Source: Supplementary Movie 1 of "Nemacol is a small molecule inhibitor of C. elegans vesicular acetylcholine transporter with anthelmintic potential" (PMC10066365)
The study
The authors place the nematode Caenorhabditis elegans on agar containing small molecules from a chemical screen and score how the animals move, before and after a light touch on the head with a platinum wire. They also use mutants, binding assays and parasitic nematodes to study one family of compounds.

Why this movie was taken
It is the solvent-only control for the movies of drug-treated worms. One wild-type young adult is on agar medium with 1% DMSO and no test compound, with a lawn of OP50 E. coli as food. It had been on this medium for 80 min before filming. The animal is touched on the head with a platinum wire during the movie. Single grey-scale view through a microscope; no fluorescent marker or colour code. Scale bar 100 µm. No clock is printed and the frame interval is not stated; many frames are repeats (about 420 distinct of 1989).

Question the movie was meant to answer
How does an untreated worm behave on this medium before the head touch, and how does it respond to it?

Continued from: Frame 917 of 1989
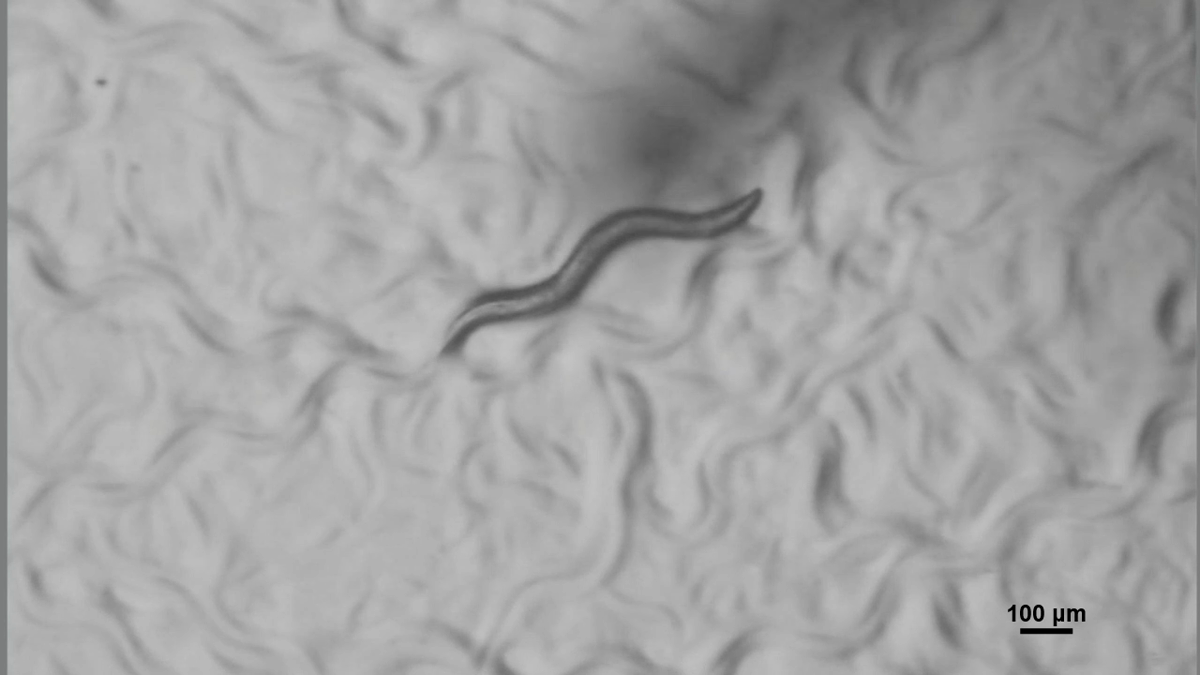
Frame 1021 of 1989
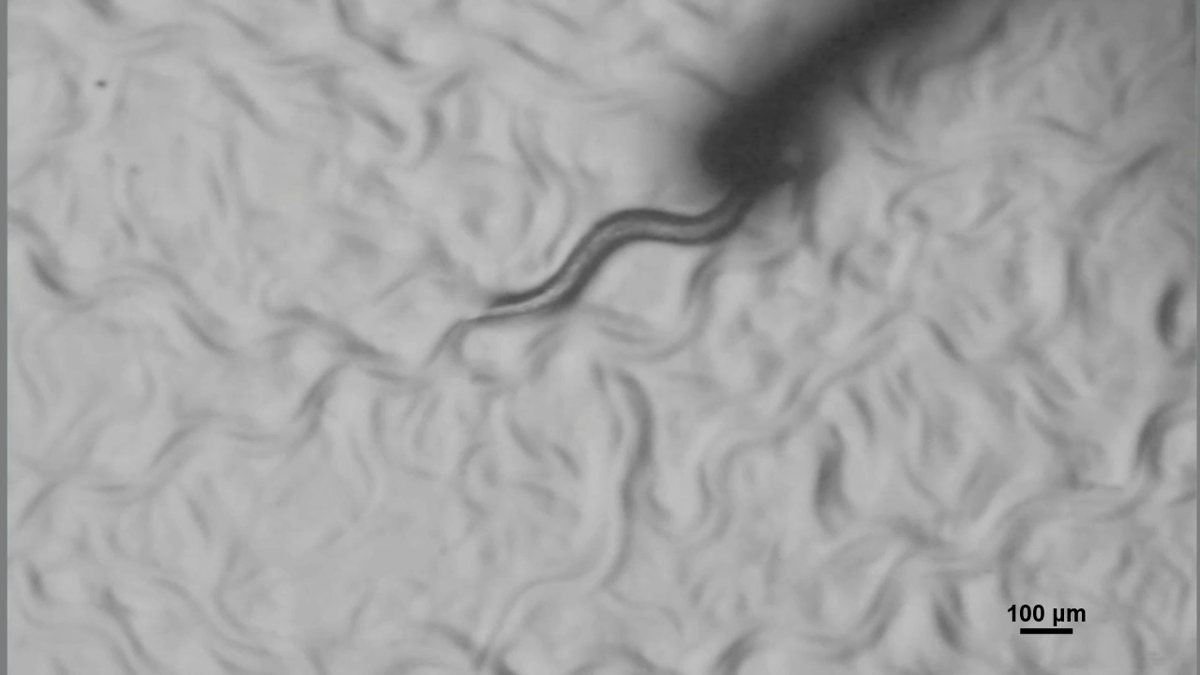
The worm nearly stops for a short spell, then picks up its forward crawl before the wire reaches its head, so the forward circuit probably falters without giving up command. The head hooks toward the wire's side, and for about 30 frames, with the hook held, texture inside the body moves along the path at under a third of its usual rate while nose and tail both gain very little. The wire, still blurred and so above the worm, has drawn off and is coming back alongside during this lull. Nothing touches the animal, so the pause could be chance or a response to faint vibration.

The head then extends, the worm regains much of its pace, and the nose tip curls the other way just before the wire covers it. This orderly alternation fits the ongoing undulation, although a slight withdrawal from the wire cannot be excluded. Over the whole interval the tail draws roughly 100–125 µm along its track, against about 165 µm at the earlier pace, with most of the gain after the lull. The mid-body crest holds its place on the agar throughout.

The wire becomes darker and more sharply edged as it descends. It now hides the head, where touch neurons or nose sensors could be stimulated, but contact itself cannot be seen. No reversal is visible yet.

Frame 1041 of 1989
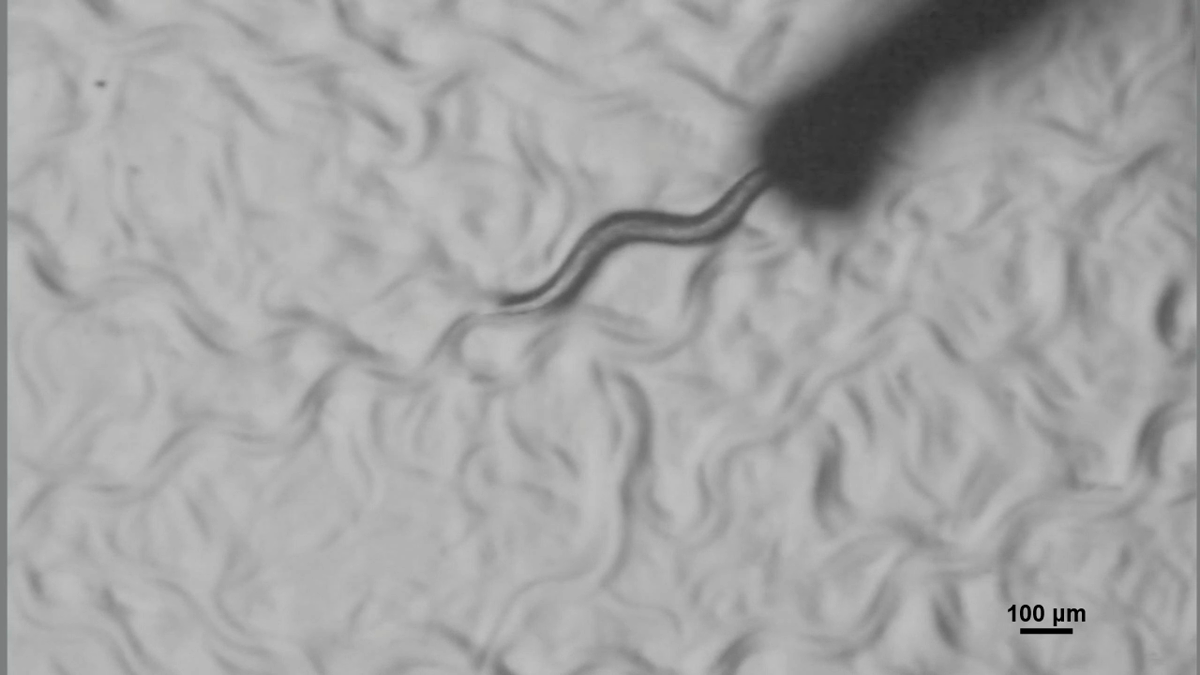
The worm is still in its forward state, creeping ahead with no backing even as the wire comes down over its head a second time. Measured against the lawn grooves, the tail gains about 20–30 µm, near what the earlier pace predicts, while the body bends keep their depth and place on the agar.

The wire first lifts clear, exposing a slender, intact head curved over an arch with its nose tipped away from the wire. The first pass therefore caused no visible recoil or lasting deformation, and the curl continues the head swing already under way. If the wire touched then, the stimulus was probably too weak to switch command from AVB to AVA, or the response had not yet begun.

The wire then returns, sharper-edged and so closer to the plane of the worm, and hides the head again. Contact with the nose or touch-neuron endings is now more likely, but it remains unseen, and the visible neck is neither clearly pushed aside nor withdrawn.

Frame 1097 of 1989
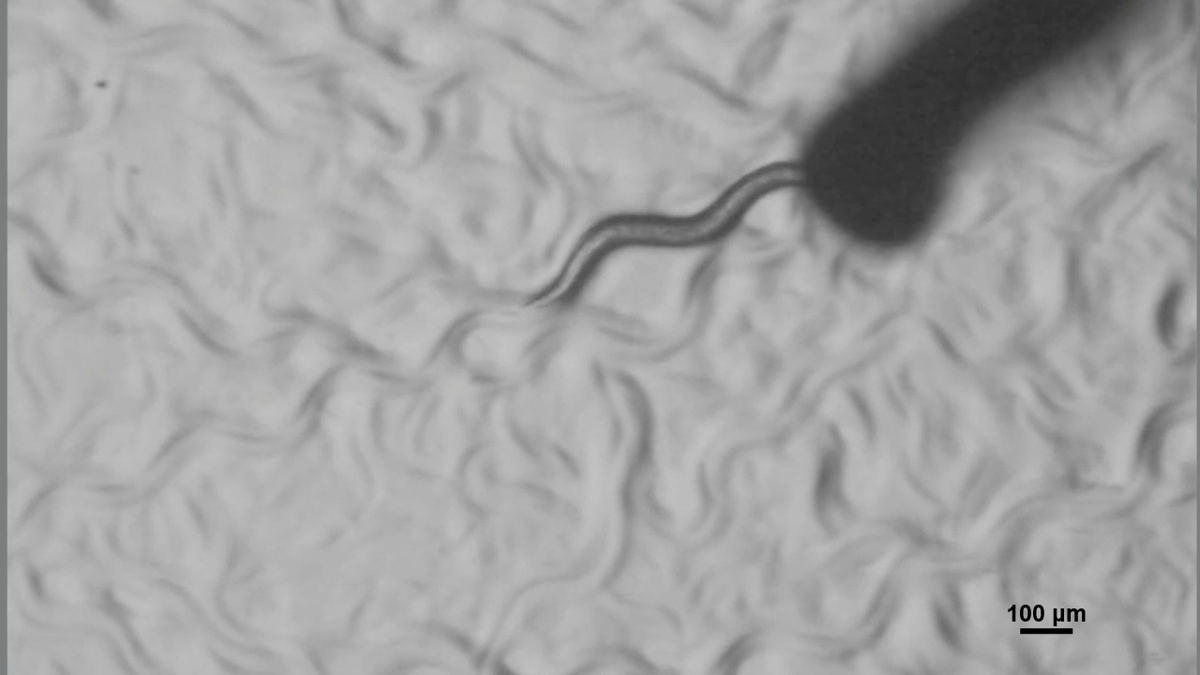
The worm keeps moving forward while the wire sweeps back and forth over its head and neck, so the forward circuit probably still holds command. Its tail gains about 50–60 µm along its own track, against roughly 80 µm expected from the baseline pace. It moves only slightly more slowly while the wire covers most of the neck than after the wire draws back toward the nose, and it never retreats, so this is too small to call a touch response.

When the wire uncovers the neck, the arch stands at nearly the same place on the agar as before, while the mid-body bends shift only slightly rearward. The body is therefore still sliding through its wave, with no visible push or recoil.

The touch neurons may have been stroked, but contact remains hidden. The wire may be passing just above the cuticle, the touch may be too weak to recruit AVA, or backing may be delayed; these frames cannot tell which.

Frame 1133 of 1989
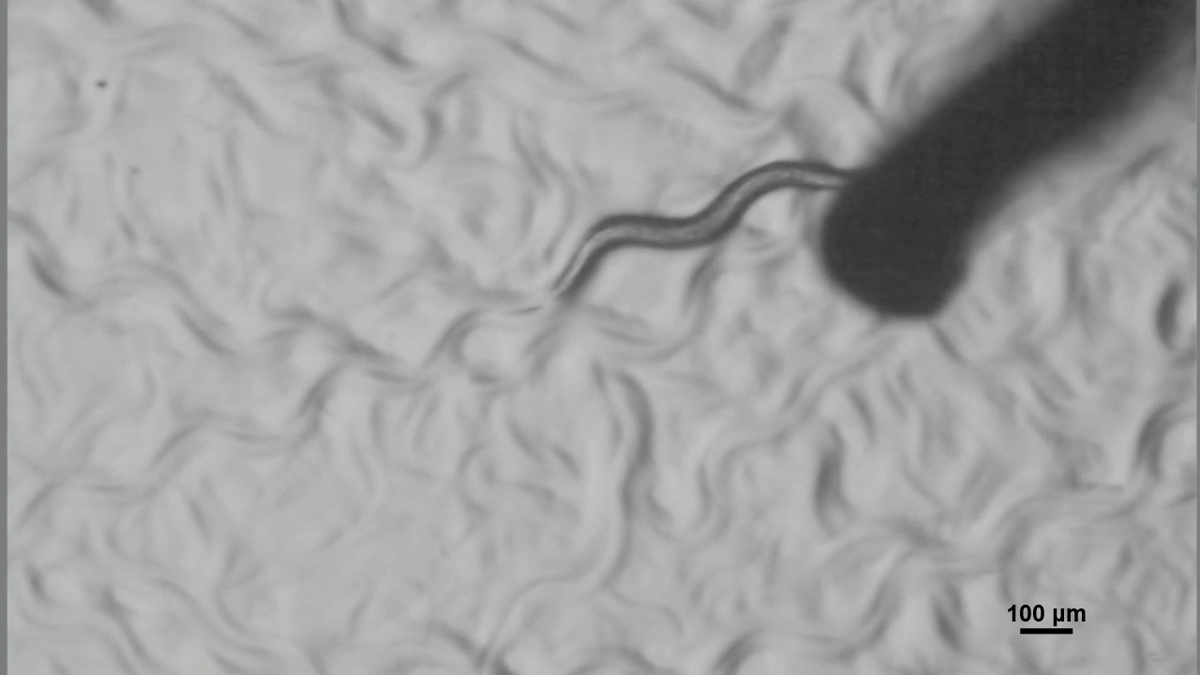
The worm's tail is still advancing and no backing has begun, so the forward circuit probably keeps command through this further pass of the wire. The tail draws about 55 µm along its track, close to the baseline pace, while the mid-body bends barely shift on the agar and keep their depth. The body-wall muscles are therefore still passing the wave rearward with little slip.

When the wire clears the nose, the head is intact and extends past the neck arch, with its earlier curl mostly opened out. This fits a continuing head swing and argues against a recoil from the previous pass. The nose gains little ground before the wire meets it again, but this glimpse is too short to show a pause.

The wire first abuts and hides the nose, then crosses to the other side of the head. Nose or anterior touch is now likely, but the visible neck is not pushed aside, so contact may be absent or light. If it occurred, AVA-driven reversal has not yet followed.

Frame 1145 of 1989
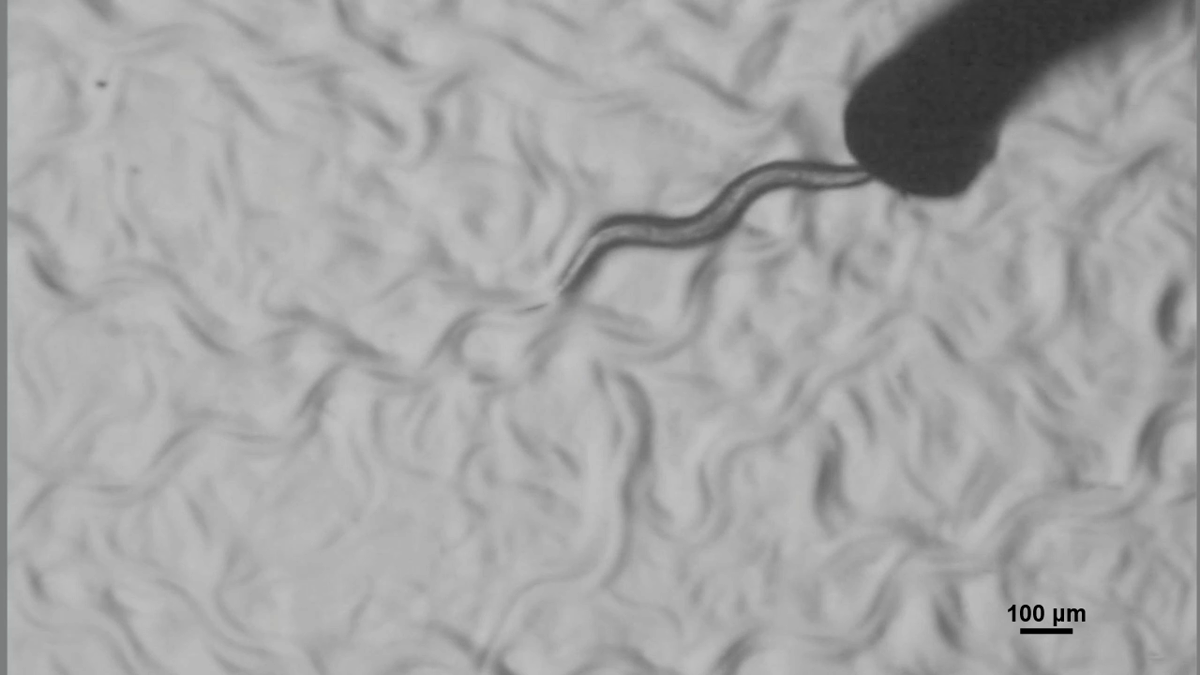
The worm has not reversed, but its advance is probably slackening as the wire works at its head. Its tail gains about 10 µm, where baseline pace predicts roughly 17–19 µm; over so short an interval this could still be ordinary variation. The body bends keep their depth and place on the agar, so body-wall muscle is holding its alternating contractions rather than going slack or starting a tailward retreat.

The wire edge is now nearly as sharp as the worm, so its tip probably lies close to the agar surface. It first abuts the front of the head, then sweeps across to the head's other side and leaves the tapering tip exposed along its edge, the tip curving slightly toward the wire. Head muscle may be starting the next swing, or the wire may be dragging the nose. Contact is therefore likelier than before, but the neck behind has not been pushed out of line. If ASH, FLP, OLQ or the anterior touch neurons are firing, the signal has not yet produced visible AVA-driven backing; slowing of forward drive could precede it.

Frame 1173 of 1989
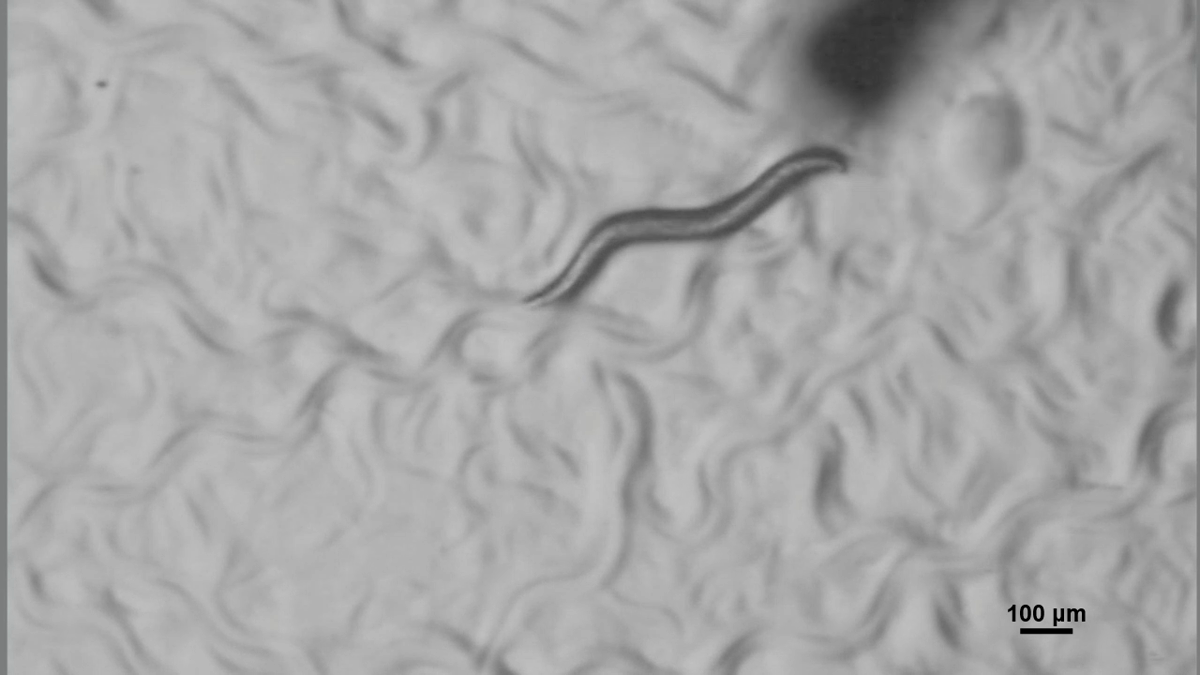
The worm is now touched and backs up: the wire visibly moves its head, and command switches from forward drive to reversal. As the wire, in sharp focus, sweeps across the head, the neck bends sideways with it by roughly 20 µm, and when the wire swings back the neck follows by a similar or larger amount. Head and wire are therefore in mechanical contact, and the stimulus is a repeated sideways push rather than a single tap. The tail stalls on its track during this push.

Then, while the wire is still over the head, the tail begins to slip rearward, and within about ten frames it retreats some 55 µm, several times faster per frame than baseline crawling. The uncovered nose lies about 55 µm behind where its tapered tip last showed beside the wire. The mid-body bends shift far less than the body sliding back through them, so the wave now runs headward along the animal. The wire lifts away from the tail side, so it cannot have pushed the whole body backward; this is active backing.

The touch neurons, perhaps with ASH, FLP or OLQ, have probably recruited AVA and A-type motor neurons while silencing AVB. The head is left hooked, so its muscles still bend strongly. A fresh round impression in the lawn ahead of the worm shows that the wire also reached the agar.

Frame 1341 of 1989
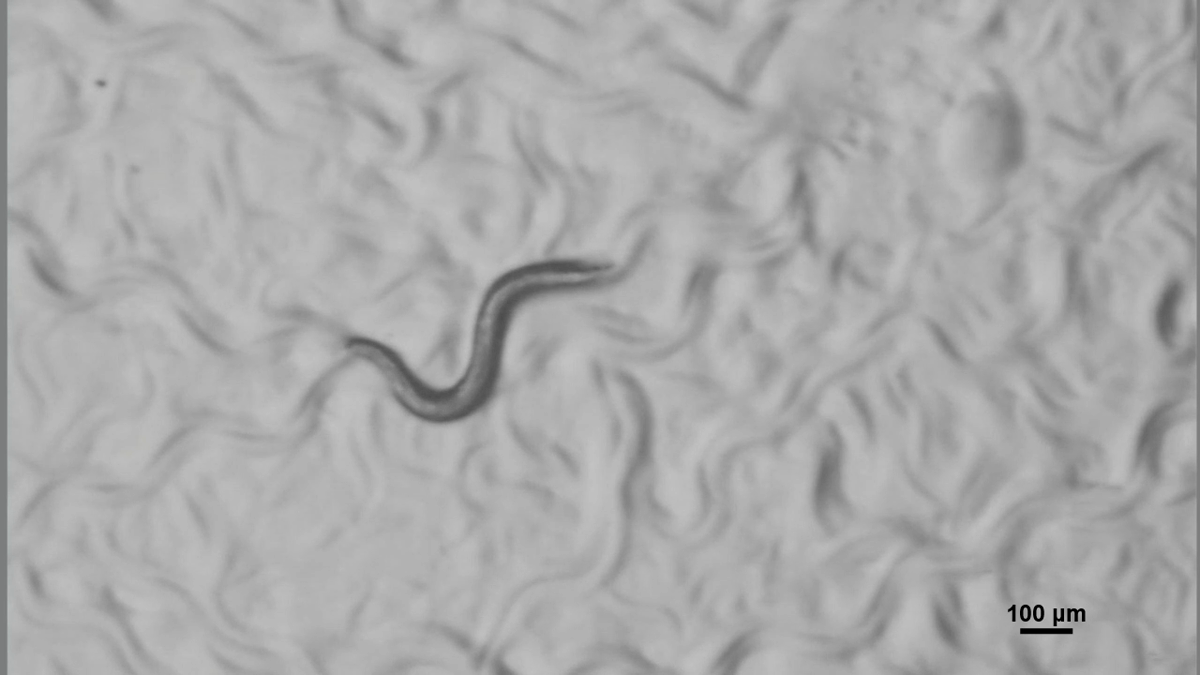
The worm sustains a vigorous escape reversal, so the touch has switched its motor state rather than merely pushed it. Early on, the wire's blurred shadow sweeps once more over the head and then withdraws for good; the worm is already backing, so this pass can only have added to the stimulus. The tail now leads: it swings down, hooks and then curls the other way, founding deeper bends that run headward while the body slides back through them. The tail shifts about 350 µm and the nose nearly 500 µm, the nose moving farther because the bends deepen.

Measured along the body's path, backing runs at about 3.2 µm per frame, roughly twice baseline crawling. The head completes a swing in about 100 frames as older, shallower bends pass out through it, against about 230 at baseline, while the new tail-founded bends are longer. Crests and troughs hold their places on the agar with little slip.

Strong AVA and A-type drive probably maintains this rhythm after the brief sensory input ends. The head mostly retraces the body's path. In other work, anterior touch makes RIM release tyramine, which through LGC-55 inhibits forward movement and suppresses head movements (PMC3614513); that fits, but fine head movements are hard to resolve. Scrape marks left by the wire support agar contact. No turn or return to forward movement has begun.

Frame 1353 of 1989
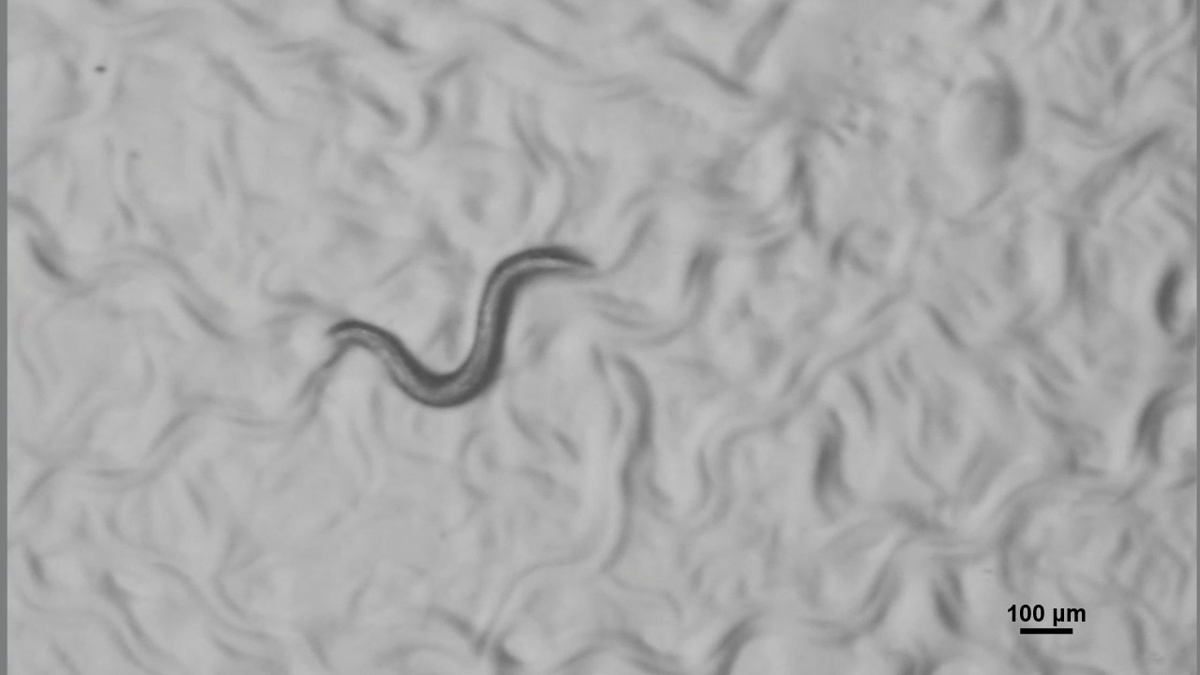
The worm is still backing, and by frame number its escape pace has not faded. Allowing for an upward drift of the view, the nose retreats about 50 µm and the tail end about 30 µm in this short interval, at or slightly above the preceding reversal rate and well over baseline crawling. The mid-body trough and the crest behind the head keep their places on the agar while the body slides back through them, so AVA and A-type drive probably remains high.

The tail arches over and turns down the other way, founding the next bend of the headward wave. The head changes too: it was nearly straight, and its tip now curves toward the inside of the neck bend, about 20 µm off the line the body had occupied. Head muscle therefore is not wholly relaxed, which tempers the earlier suggestion of suppressed head swings. This may be the wave reaching the head or, less certainly, the start of a turn; forward drive has not resumed.

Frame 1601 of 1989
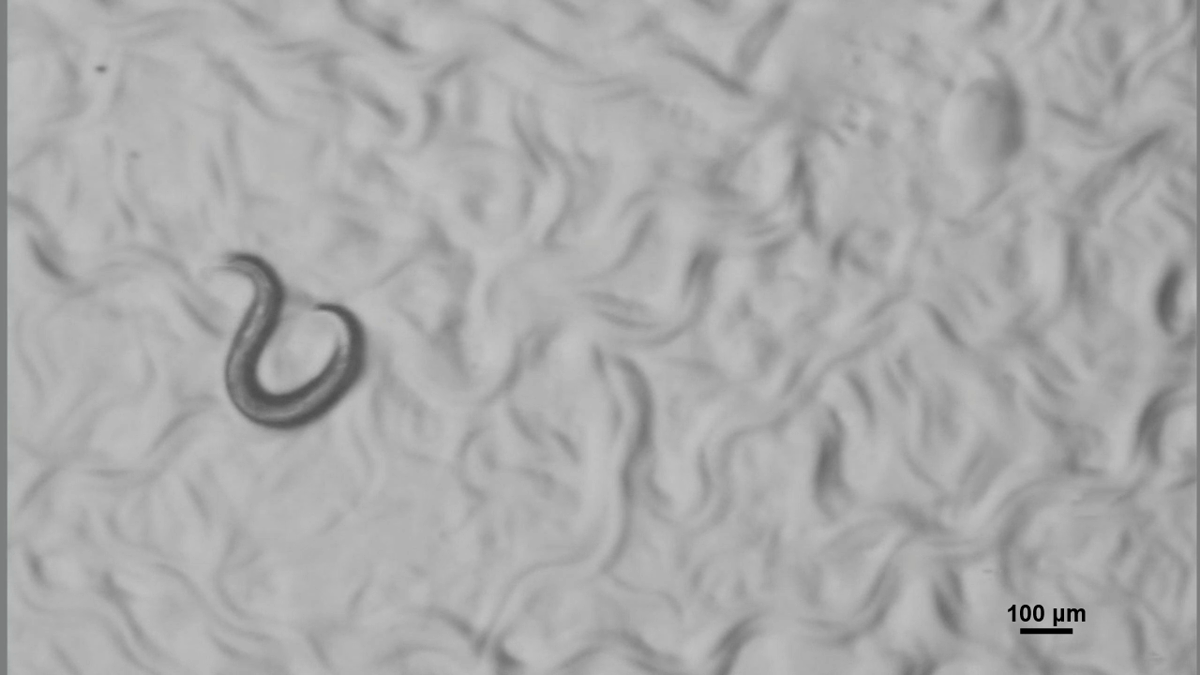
The worm ends its escape reversal, folds its front end into a deep turn and begins to move forward again, the opening of an omega turn. Backing first continues for about one more cycle at a slower pace: along the path it falls by about a fifth, and the tail now needs nearly 200 frames to swing over and back. Tail-founded bends stay nearly fixed on the agar as the head slides back through them, so A-type drive probably persists but is fading. The head curve seen at the last note was therefore the passing wave, not the turn's onset.

Near the end the nose, which had curved to the other side, straightens and then sweeps strongly into the concave side of the mid-body bend until it faces the rear body. At nearly the same moment the tail stops retreating and is drawn forward along its own track, by about 25 µm. The deep head bend and the return of forward drive therefore start together, which probably marks AVA activity falling and the B-type system taking over.

In other work, omega turns follow long touch-evoked reversals and start with a steep ventral head bend as the animal reinitiates forward movement (PMC3614513), a bend attributed to neurons such as SMDV and RIV. The curl is therefore probably ventral, though no vulva is resolved. The turn would point the worm away from the touch.

